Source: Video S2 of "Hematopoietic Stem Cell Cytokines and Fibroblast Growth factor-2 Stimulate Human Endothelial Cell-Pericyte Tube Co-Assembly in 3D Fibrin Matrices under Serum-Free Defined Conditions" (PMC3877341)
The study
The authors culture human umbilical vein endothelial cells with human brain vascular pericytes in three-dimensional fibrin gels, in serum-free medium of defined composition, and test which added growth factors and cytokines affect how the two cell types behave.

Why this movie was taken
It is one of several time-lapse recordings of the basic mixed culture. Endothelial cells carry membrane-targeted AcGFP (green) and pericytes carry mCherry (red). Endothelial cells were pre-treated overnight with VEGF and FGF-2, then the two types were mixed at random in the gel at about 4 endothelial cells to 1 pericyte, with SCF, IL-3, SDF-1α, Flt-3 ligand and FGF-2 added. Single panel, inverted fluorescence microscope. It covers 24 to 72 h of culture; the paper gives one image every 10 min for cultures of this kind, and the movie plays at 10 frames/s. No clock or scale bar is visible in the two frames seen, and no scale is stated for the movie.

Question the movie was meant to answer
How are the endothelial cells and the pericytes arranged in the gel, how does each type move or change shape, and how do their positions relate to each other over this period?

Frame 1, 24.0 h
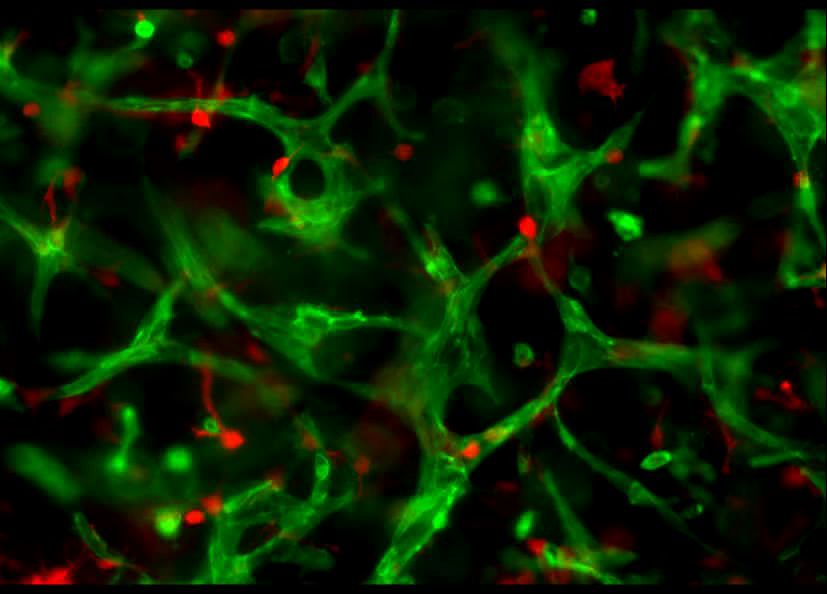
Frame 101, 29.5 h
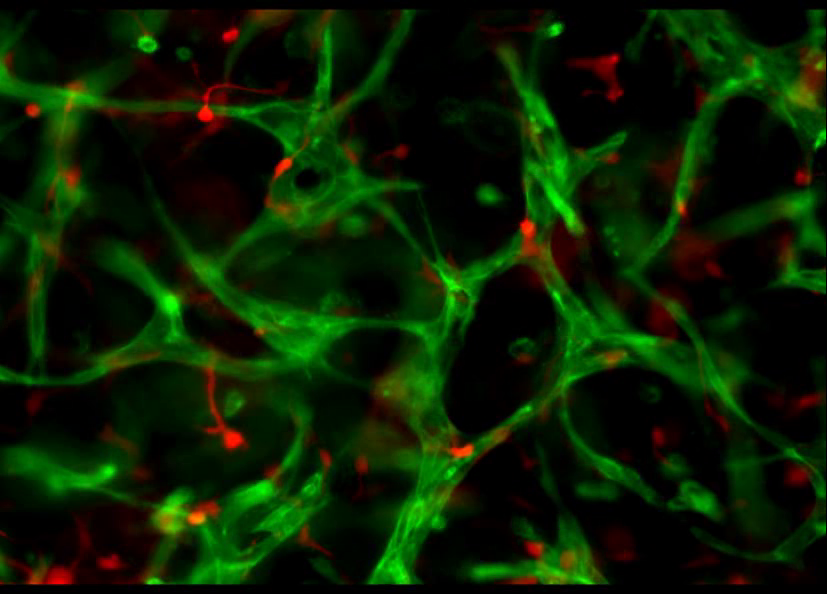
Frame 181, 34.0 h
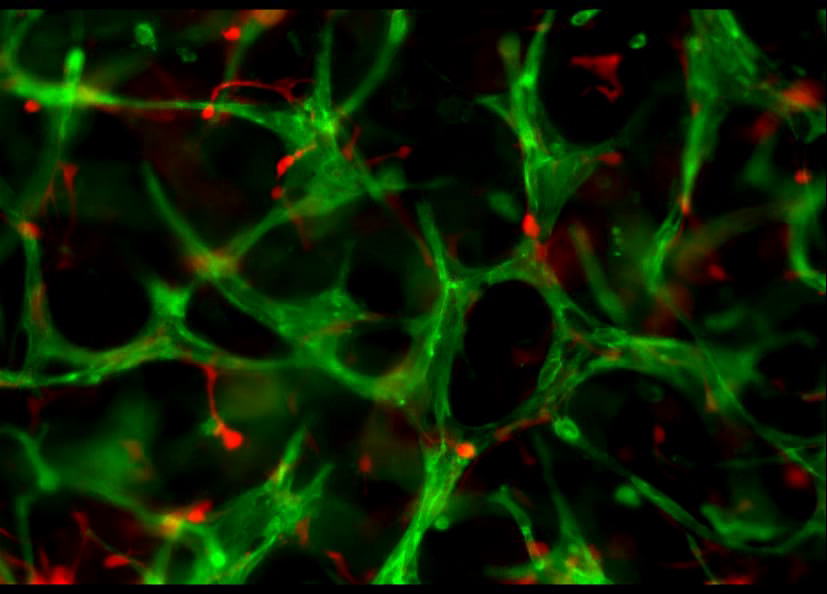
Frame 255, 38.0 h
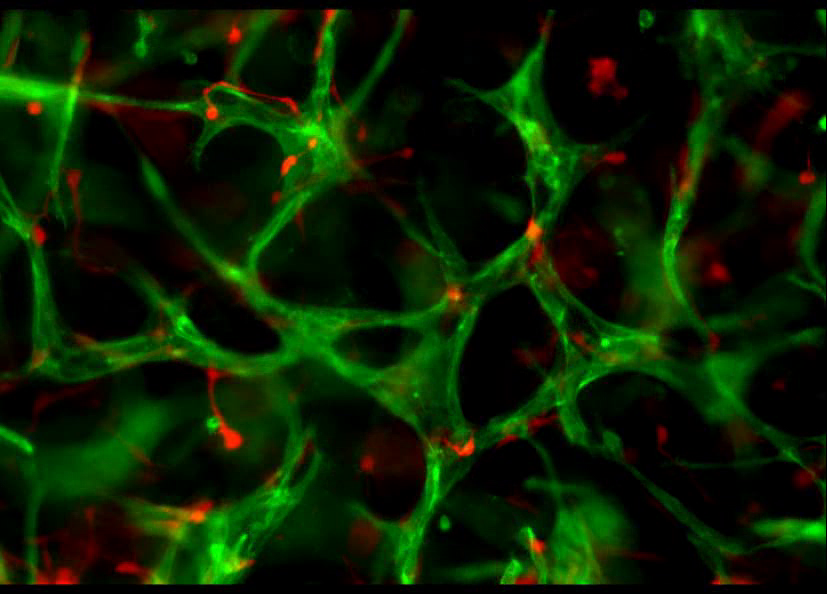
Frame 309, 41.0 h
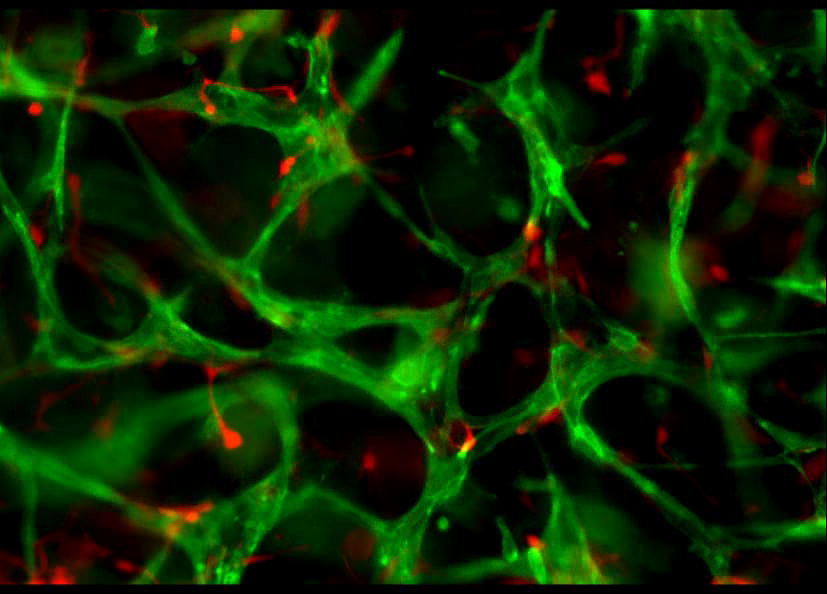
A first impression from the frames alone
Endothelium moves onto largely stationary pericytes, so co-location rises without much pericyte migration. Most compact pericyte bodies stay local while endothelial cords close, shift, part and rejoin around them. The earlier summary gives mCherry signal on or beside in-focus endothelium at about chance at 24 h and about 1.3 to 1.8 times chance from 33 h. Pericyte recruitment is the known explanation for such a rise. Here much of it could come from endothelial strands arriving at or persisting beside stationary pericytes, and from pericyte processes lengthening. The motion contrast is seen in the frames; its contribution to the rise is inference.

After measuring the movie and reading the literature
Who moves when pericytes and endothelium meet?
In this movie the vessel-lining cells did the moving in 24 of 41 new contacts with tracked pericytes, but also in 19 of 29 lost ones, and contacts formed no more often than chance and were lost about half as often as chance.

Human endothelial cells and pericytes mixed in fibrin come to lie together, normally read as pericytes being recruited. The first reader suggested the reverse: pericytes stay and endothelium comes to them. Two decisive tests, 3D tracking and receptor blockade, cannot be run here, and the sprouting movies failed as a real positive control.

The contrast in motion is partly there. Compact bodies in Video S2 shift about one diameter over 12 h or more (29 tracks), though 22% of 101 exceed about two diameters within 12 h. The whole mCherry signal turns over as fast as endothelium, as processes lengthen and change. Bodies near endothelium rise from 1.02 to 1.41 times chance and then plateau, in line with 57% to 71% in the paper's Fig 6B. The rise in the whole red signal is not robust to bleed correction.

Which cell closes the gap? Endothelial displacement alone suffices in 24 of 41 gains, body movement alone in 2. It also suffices in 19 of 29 losses. Compared with the same tracks placed elsewhere, real bodies gain contacts at the chance rate (0.122 vs 0.117) and lose them at about half of it (0.121 vs 0.230, below 40 of 40 shifts). Loss is below the shifted mean in 4 of 4 mixed movies, beyond all shifts in 2. This favours contacts that last over endothelium homing in.

Results that count against this reading: with bodies frozen, the lower loss weakens and is within the shifted range in all four movies, so small pericyte movements probably help; and frozen positions gain contacts above chance in S3 and S1, which favours arrival there.

The frozen test is split. For the whole signal, pericytes held at 24 h overlap later endothelium at 1.0-1.2, while endothelium held at 24 h overlaps later pericytes at 1.3-1.8. For bodies, freezing either cell gives a similar rise. The whole signal fits endothelium of 8 h earlier better than of 8 h later in S2 (1.68 vs 1.37), S3 and S4; S1 depends on definition, and the body-only lag is not significant in S2 or S3. Synthetic masks confirm the sign of the test.

Pericytes following endothelial paths is known in tumours and movement in guidance tunnels is known in gels. What remains new is the separation of gain from loss in this culture. Seen: relative motion and timing in projection. Untested: true contact, adhesion, stable junctions, tunnels. This is a modest refinement of recruitment, not its replacement.

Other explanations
1. Endothelium arrives at stationary pericytes and this makes the rise (the finding; about 17%). For: 24 of 41 gains need only endothelial displacement; body-only frozen overlap rises as much as real; frozen-position gain rates are high in S3 (0.199 vs 0.112) and S1 (0.157 vs 0.104). Against: S2 real gain rate is at the chance level; 19 of 29 losses are equally endothelium-driven; whole-signal overlap with 24-h pericytes stays 1.0-1.2, its own stated refuting result.

2. Classical recruitment by pericyte body migration (about 15%). For: 22% of tracked bodies exceed about two diameters in 12 h; loss falls when bodies are allowed to move (S2 0.121 vs 0.152 frozen); lag sign of the whole signal; published tracking. Against: body movement alone gives 2 of 41 tracked gains. Fast migrants escape this tracker, so not excluded.

3. Imaging effect: bleed, focus, projection (about 13%). For: red rises with green (median R 9-20 where G>120); whole-mask ratio depends on subtraction; vessels leaving focus could shift lag values. Against: the S2 lag asymmetry is 0.32 without and 0.33 with subtraction; isolated bodies carry no green excess (0.1 grey level at red 142, n=508).

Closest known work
Nearest: PMC6018425 (passages opened): tumour intravital imaging; pericytes follow the path of endothelial cells at a distance and similar speed. Same trailing order; different tissue. 
PMC9441561 (passages opened): review of this culture family; pericytes hardly migrate without endothelium, become motile with it, and move in guidance tunnels made by endothelial tubes. No gain/loss or lag measure in passages read.
PMC3877341 (source, passages and Figs 1, 6): association rise; sprouts toward pericytes in another geometry.
PMC6770602 (passages opened): aortic ring tracking; pericytes move independently and after sprouting. Opposes purely stationary pericytes.
PMC11219904 (passages opened): collagen co-culture; movement assigned to pericytes, smooth muscle cells move little.
PMC2688382 (abstract only): mural cells define a stabilizing context, which fits retention.
Left as new: separate contact gain and loss rates against shifted positions, and which cell's displacement suffices, in a mixed fibrin culture.

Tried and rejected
Whole-mask overlap as proof of a rise: depends on bleed subtraction. Body-only frozen test: non-discriminating; in S1 freezing pericytes or endothelium both reproduces the rise (last quarter real 2.15, frozen pericytes 2.21, frozen endothelium 2.67). Body-only lag: not significant in S2 or S3. S1 whole-signal lag: sign and size depend on definition. S5/S6 as positive control for endothelium arriving: S6 the expected sign only at the longer lags (longest 1.14 past, 1.71 future), S5 opposite (1.78, 0.65). Lower loss with frozen bodies: below the shifted mean but not beyond the shifted range in any of 4 movies. Checks gave no output and were rerun lighter (17, 20, 31). Windows overlap in a check, so percentiles are descriptive, not p values.

